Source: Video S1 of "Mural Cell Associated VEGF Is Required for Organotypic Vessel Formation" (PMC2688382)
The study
The authors grow primary human endothelial cells together with primary human mural cells (here vascular smooth muscle cells) in microtiter plates, and use imaging, inhibitors and gene knockdown to ask how mural cells affect endothelial cell behaviour.

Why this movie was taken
It is the basic time-lapse description of the untreated co-culture. Human umbilical vein endothelial cells (HUVEC) expressing GFP were seeded together with human pulmonary artery smooth muscle cells in a 96-well plate. Only the endothelial cells are fluorescent (shown in grey); the smooth muscle cells are unlabelled and not visible. Single panel, Zeiss LSM 510 Meta, 37°C, 5% CO2, one image every 15 min. Several movies from different time points were merged: the lower left label gives the segment number and its time range, the lower right label gives hours. Jumps may occur between segments, and it is not stated whether the field is the same. The caption says day 0 to day 9, but the last frame supplied reads 91 hrs. No scale given.

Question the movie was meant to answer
How do the number, shape, movement and arrangement of the endothelial cells change over time in co-culture with smooth muscle cells?

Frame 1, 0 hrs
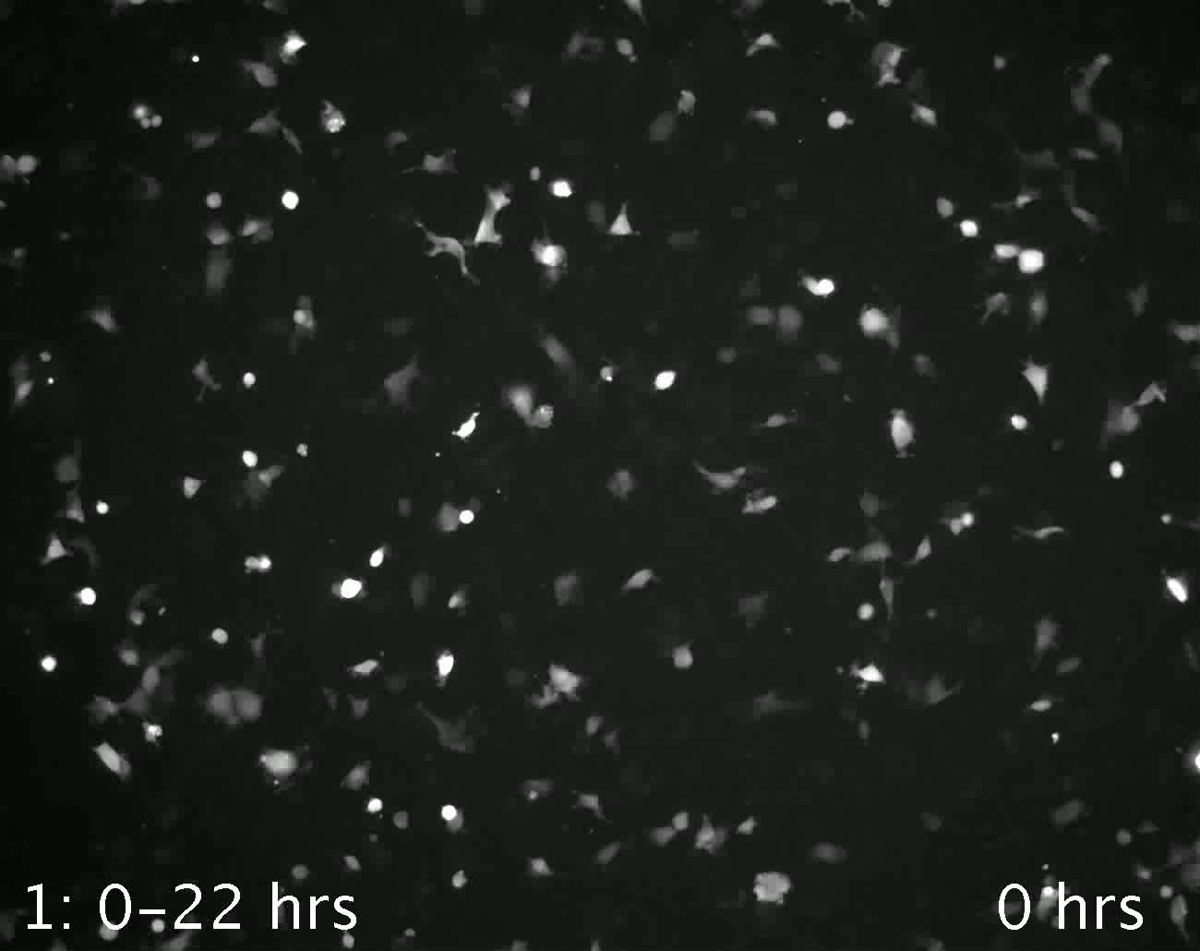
Two primary human cell types share this well: GFP-expressing umbilical vein endothelial cells, the only ones we see, and unlabelled pulmonary artery smooth muscle cells, which presumably occupy much of the dark space between them. In a vessel, endothelial cells form the lining, joined by junctional proteins such as VE-cadherin, while mural cells wrap that lining and signal to it through contact, matrix and secreted factors (angiopoietin-1, TGF-β and Notch are known from other work). Endothelial cells alone on plastic typically make a flat cobblestone sheet. The experiment asks what number, shape, movement and arrangement they adopt when mural cells are their neighbours and no factor has been blocked.

At the start, the endothelial cells are a dispersed population still attaching. Many are compact, round and bright, as expected of cells that have not yet flattened, since a thick cell body concentrates its GFP; uneven expression probably adds to the range of brightness. Others have already adhered and become triangular, spindle-shaped or branched, extending short processes, so spreading is under way but unsynchronised. Most sit singly, with a few pairs and small clusters that could be chance landings. There is no sheet, cord or network yet, and one frame cannot show migration or division.

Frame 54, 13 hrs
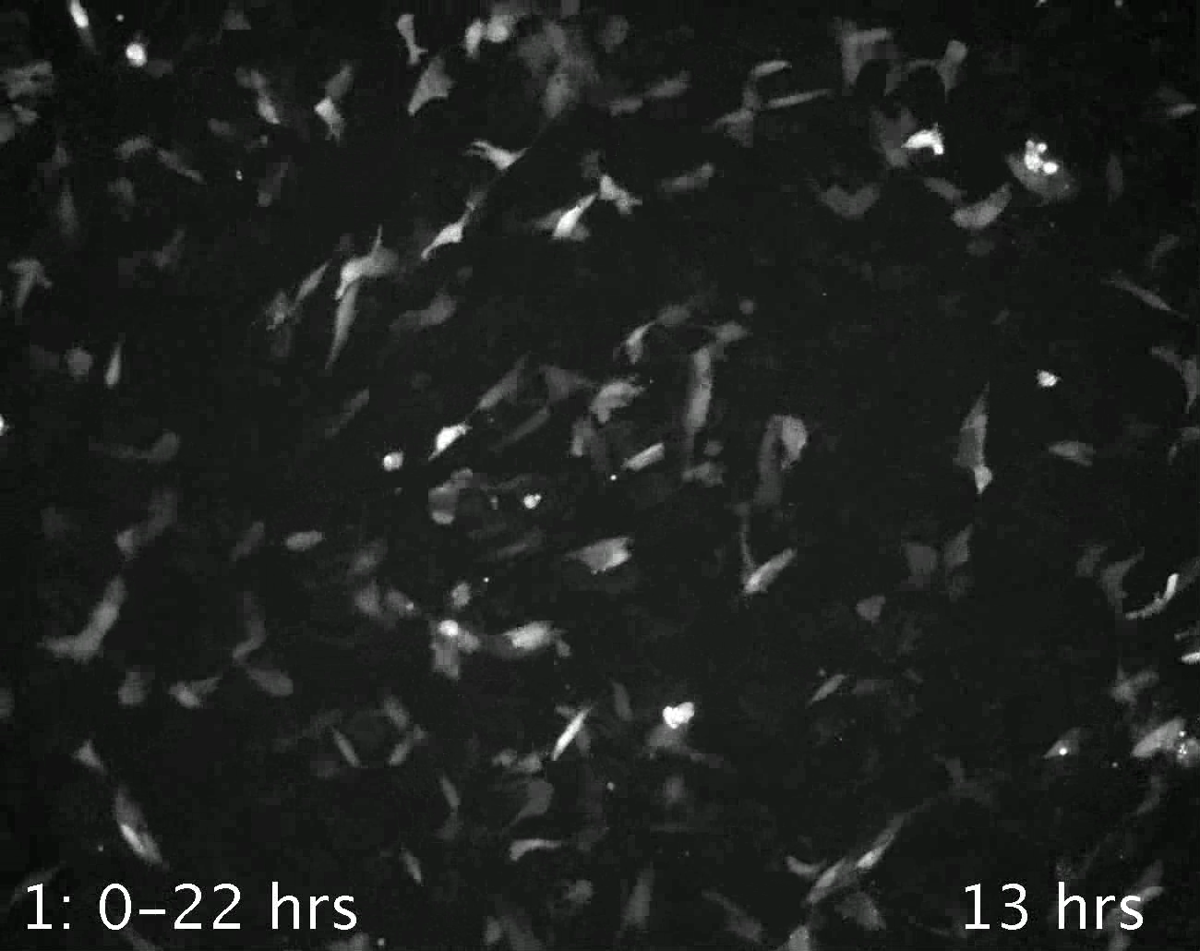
The endothelial cells have finished attaching and become a motile, elongated population. Spreading was fast: within about two hours roughly two thirds of the compact, bright cells had flattened into dimmer spindles, triangles and branched shapes, as integrin adhesion and actin-driven protrusion would produce. Elongation followed more slowly, the typical width falling from about 0.6 to 0.5 of the length. Neighbours repeatedly changed position and made or lost contacts, while one bright cell near the edge stayed almost in place for hours, which argues for individual migration over a shift of the whole field. The cells also slow: their typical displacement between frames drops by about a quarter from the first hours to 10–12 hours.

By 13 hours, many cells near the centre and above it lie roughly parallel, some end to end or side by side. The unseen smooth muscle cells or their matrix may be guiding them, since elongated mural cells tend to align in culture, but this movie cannot show that. Contacts remain local, with no continuous network.

The few rounded cells could be dividing or detaching. One bright body has split into rounded lobes since about 12 hours, but the lobes stay together over a flat cell, so this could be blebbing under stress as well as the start of death. The number of cell bodies stays nearly level, so any division is small or balanced by loss.

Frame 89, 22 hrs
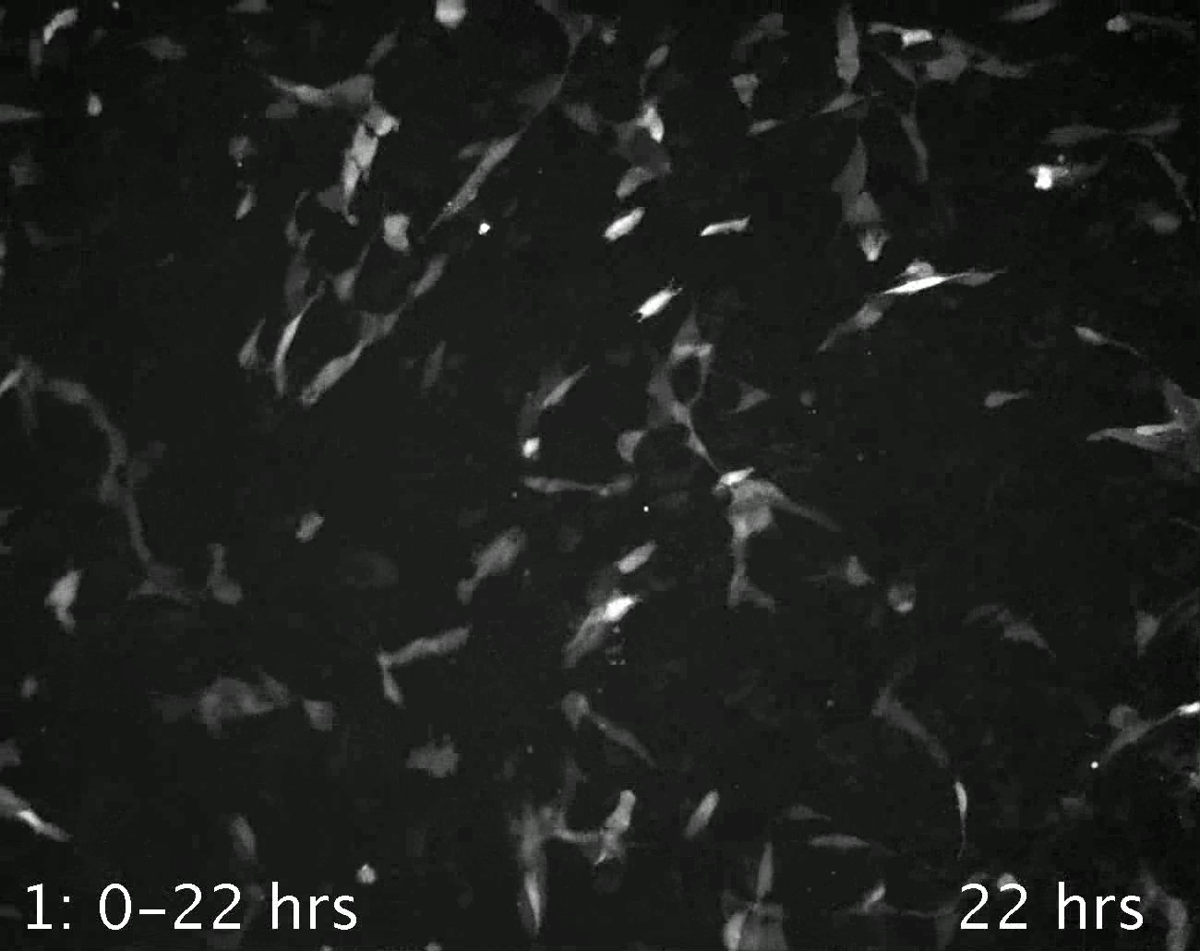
The endothelial cells are beginning to assemble, shifting from mostly single migrants to short multicellular cords. Near the centre, contacts present from about 16 hours persist while their members rearrange; by 22 hours, they form a group around a small gap, joined by a thin process to a second branched group. A long curved strand takes shape at the left side late in the interval, and a branched group above and left of centre stretches into slender chains. Such lasting contacts suggest junctional adhesion, probably through VE-cadherin, with matrix or smooth muscle guidance possible but unseen.

Many cells still migrate alone: one bright spindle moves away from the centre, draws out a long tail by 20 hours, then has shortened by 22 hours. Gaps have widened and fewer separate cells are visible, reflecting joining, departure or death. One fragmenting bright body dwindling to a speck supports some death. The cords remain unconnected across the field, and no lumen can be inferred.

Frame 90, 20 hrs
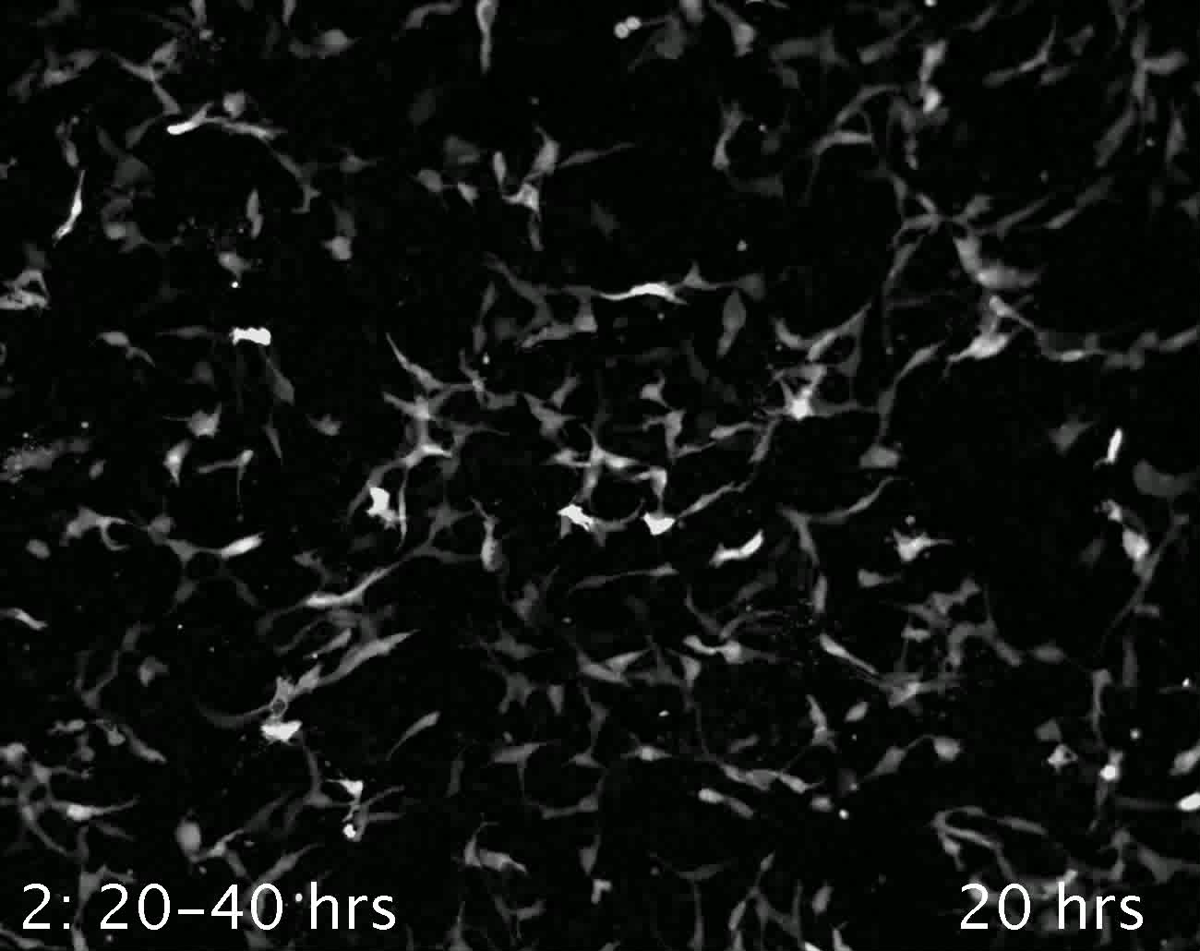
The endothelial cells in this second recording are at the same early stage of assembly, with cords forming from individual cells, but this is a new population, not a later state of the last one. The clock steps back from 22 to 20 hours and no cell can be matched. The cells also look smaller and more crowded, probably because of a wider view or different seeding, so the higher count is no evidence of division.

What this population adds is breadth. Near the centre and toward the upper right, spindle-shaped and branched cells meet through tapered processes, forming chains and a few loops around cell-free gaps. Similar arrangement in apparently separate fields suggests that cord formation is general in this co-culture. Smooth muscle cells may fill those gaps, unseen.

Many cells remain single or in short groups, so the network is patchy. Speckled fragments at the left suggest some death; a bright round doublet near the top could be dividing or dying.

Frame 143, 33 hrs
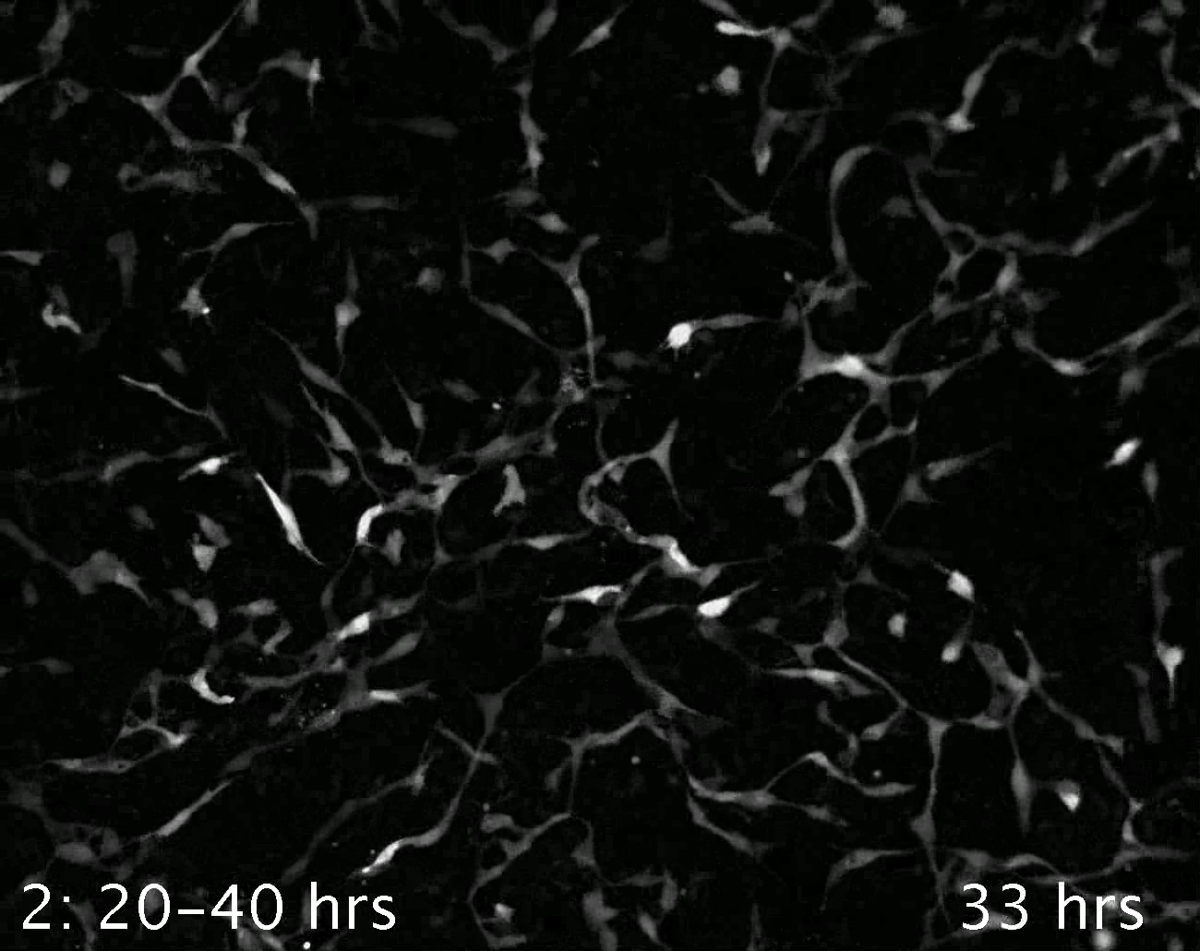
The endothelial cells are linking their short cords into a coarser, branching network, with long cellular strands now bordering wide gaps, especially right of centre and below it. Existing groups remodel rather than simply gaining cells: the crowded central cluster loses its small loops and, by 33 hours, has become a curved cord. Right of centre, a branched group extends a process toward the cells below from about 28 hours; it then thickens into a curved branch, while the group also joins the cord above. Actin-driven protrusion, junctional adhesion and tension along the cords would produce this stretching and merging, perhaps on a smooth muscle substrate.

Death accompanies assembly throughout. Cells break into speckled fragments at several sites at 22–23 hours, toward the left and near the top, and two more do so inside the central cluster, one at about 30 hours and one at about 32. Neighbouring cells still form a cord around the first of these by 33 hours, so loss and pruning probably both widen the gaps. One bright spindle left of centre migrates but remains single, and the network is still incomplete. Cell bodies become no more numerous, and if anything fewer, so the cords grow by joining; lumens are not shown.

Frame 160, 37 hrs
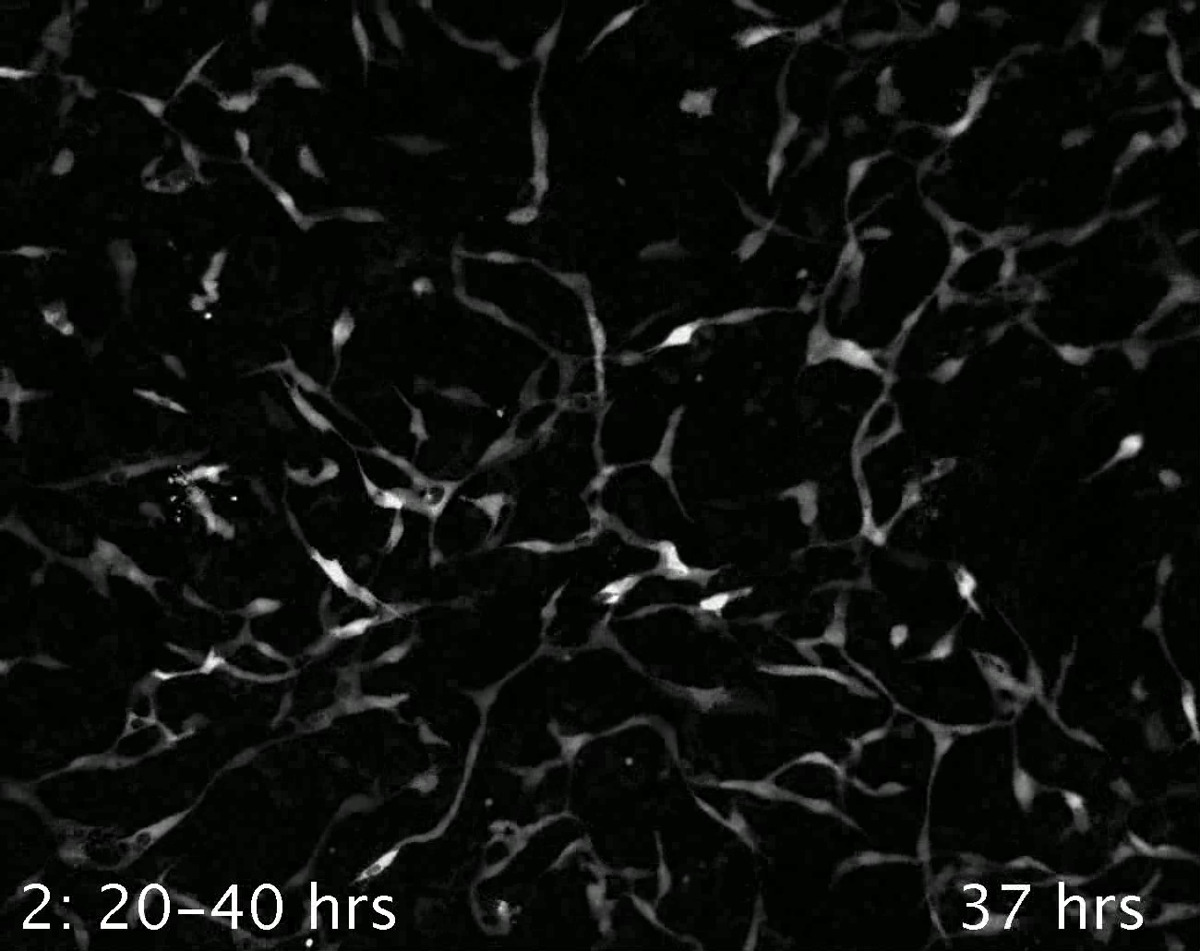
The endothelial cells are consolidating their network by recruiting a wanderer and tightening existing strands. The bright single spindle left of centre now joins: it migrates toward the cords below, draws out a long thin tail, and reaches them by about 35.5 hours, then stays in contact. Steady attachment after hours of solitary movement fits protrusion at the front followed by junctional adhesion.

Above it, a neighbouring group gathers into a compact node with radiating arms. The curved central cord straightens. The branch right of centre also becomes straighter and slimmer, as contractile tension would produce; one small loop in it narrows but stays open, while the gap beside that loop loses its outer border and opens. Small round dark spaces within the left and central nodes could be vacuoles, which precede lumens in other endothelial systems, or just gaps between cells; this view cannot decide.

Loss continues too: by about 36.5 hours bright fragments scatter beside a cell group at the left, and a cell attached to the foot of the right-hand branch speckles and shrinks, probably both dying. The branch itself persists. Many cells remain outside the network.

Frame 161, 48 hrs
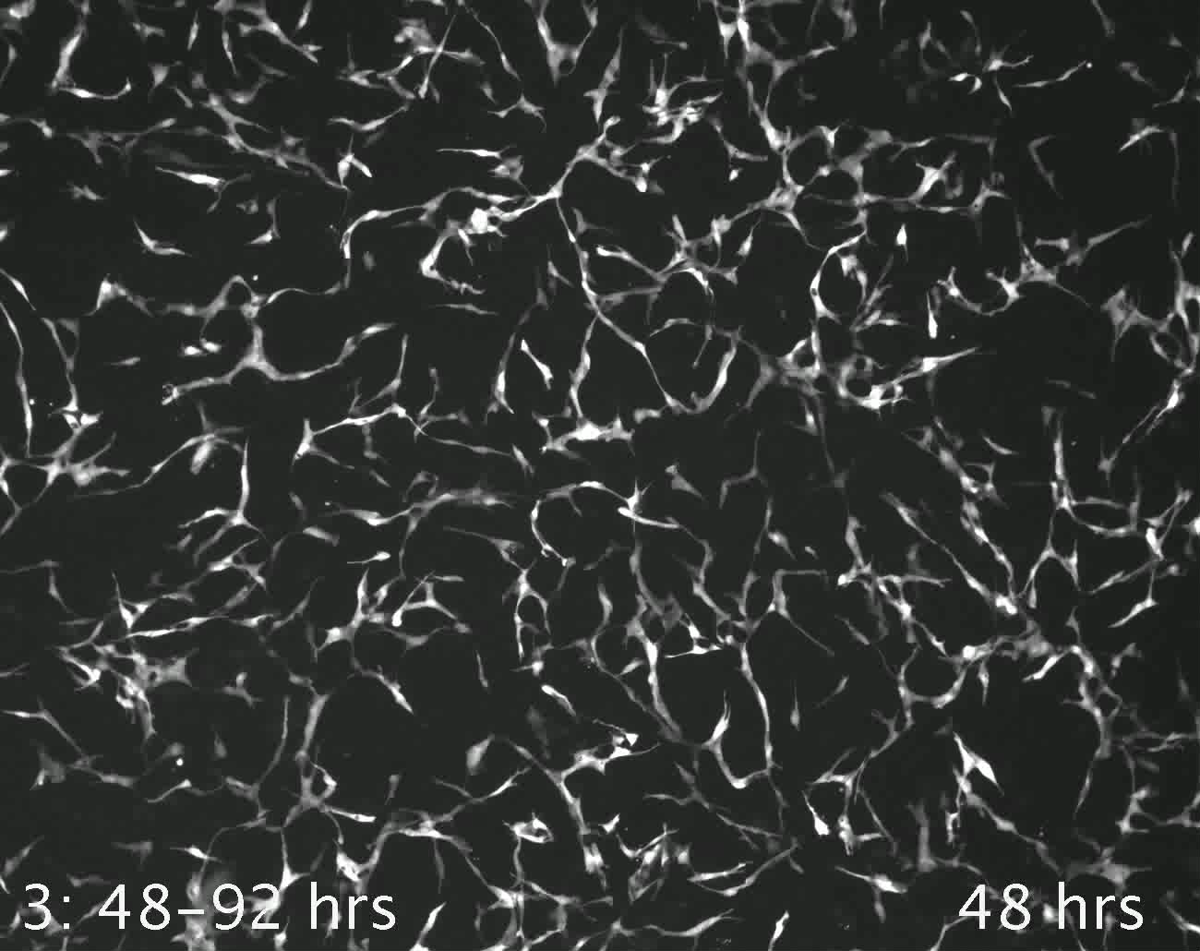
The endothelial cells in this third recording are organised as a widespread but incomplete network of cords, consistent with continued assembly into the third day. No cell can be matched across the 11-hour gap, and the cells look smaller, probably because the view is wider, so neither the higher count nor the greater brightness shows division or rising GFP.

Across this larger area, multicellular strands meet at branched nodes and partly enclose cell-free gaps of very uneven size. Above the centre, one long cord runs through several cells and forks downward; right of centre, cells crowd into a node with small loops. Junctional adhesion and tension along the cords would sustain such a pattern, with unseen smooth muscle cells probably occupying the gaps.

Many spindles still lie alone or end blindly, leaving material for further joining or pruning. Rounded cells and fragments are sparse, but a wider view could hide small debris. Lumens remain undetermined.

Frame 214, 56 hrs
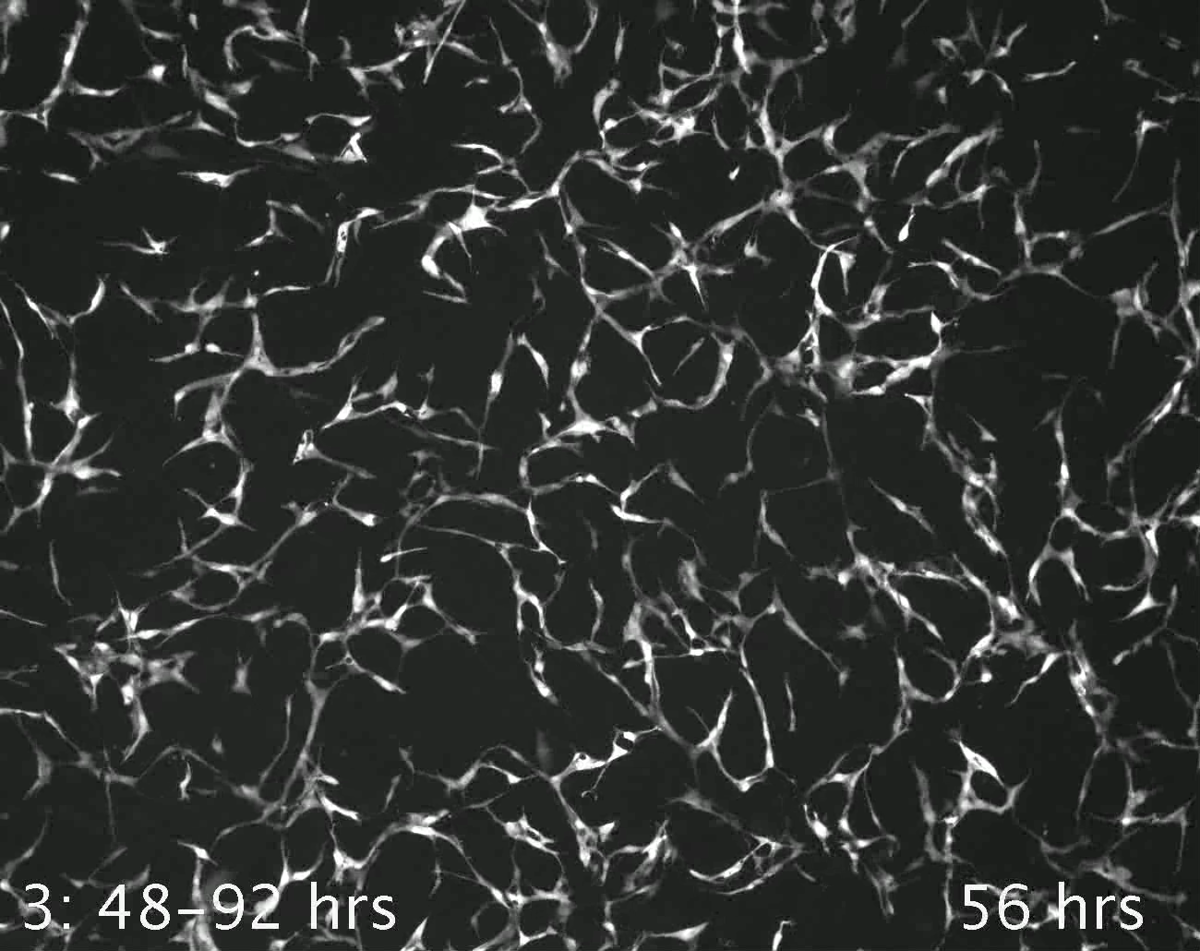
The endothelial cells are now building up a network whose main nodes hold their positions for eight hours while the links between them are exchanged, with more gained than lost: separate pieces of the network become about a fifth fewer. In the crowded node right of centre, small loops rearrange into longer strands, a bright cell that had stood alone beside it is linked to them by a thin process from about 52 hours, and the node's right side joins the chain below. Beneath the node, a slender process was already stretched toward the strands below at 48 hours; it persists and sends a side branch that reaches a neighbouring cell by about 56 hours. Protrusion along a shared path, then junctional adhesion, would explain such joining.

Links are also lost. The central cord lets go at its lower end within the first hours, while a cell along it forms a side branch toward the right-hand node. At the left, a long arm from the edge cluster disappears as a chain grows down from the neighbouring node. Contractile tension probably breaks weak contacts as stronger ones persist.

One cell retracts and rounds near 52 hours, then spreads again by 54 as what looks like a single cell, so brief retraction fits better than division. The number of cell bodies stays level, so remodelling explains most of the change.

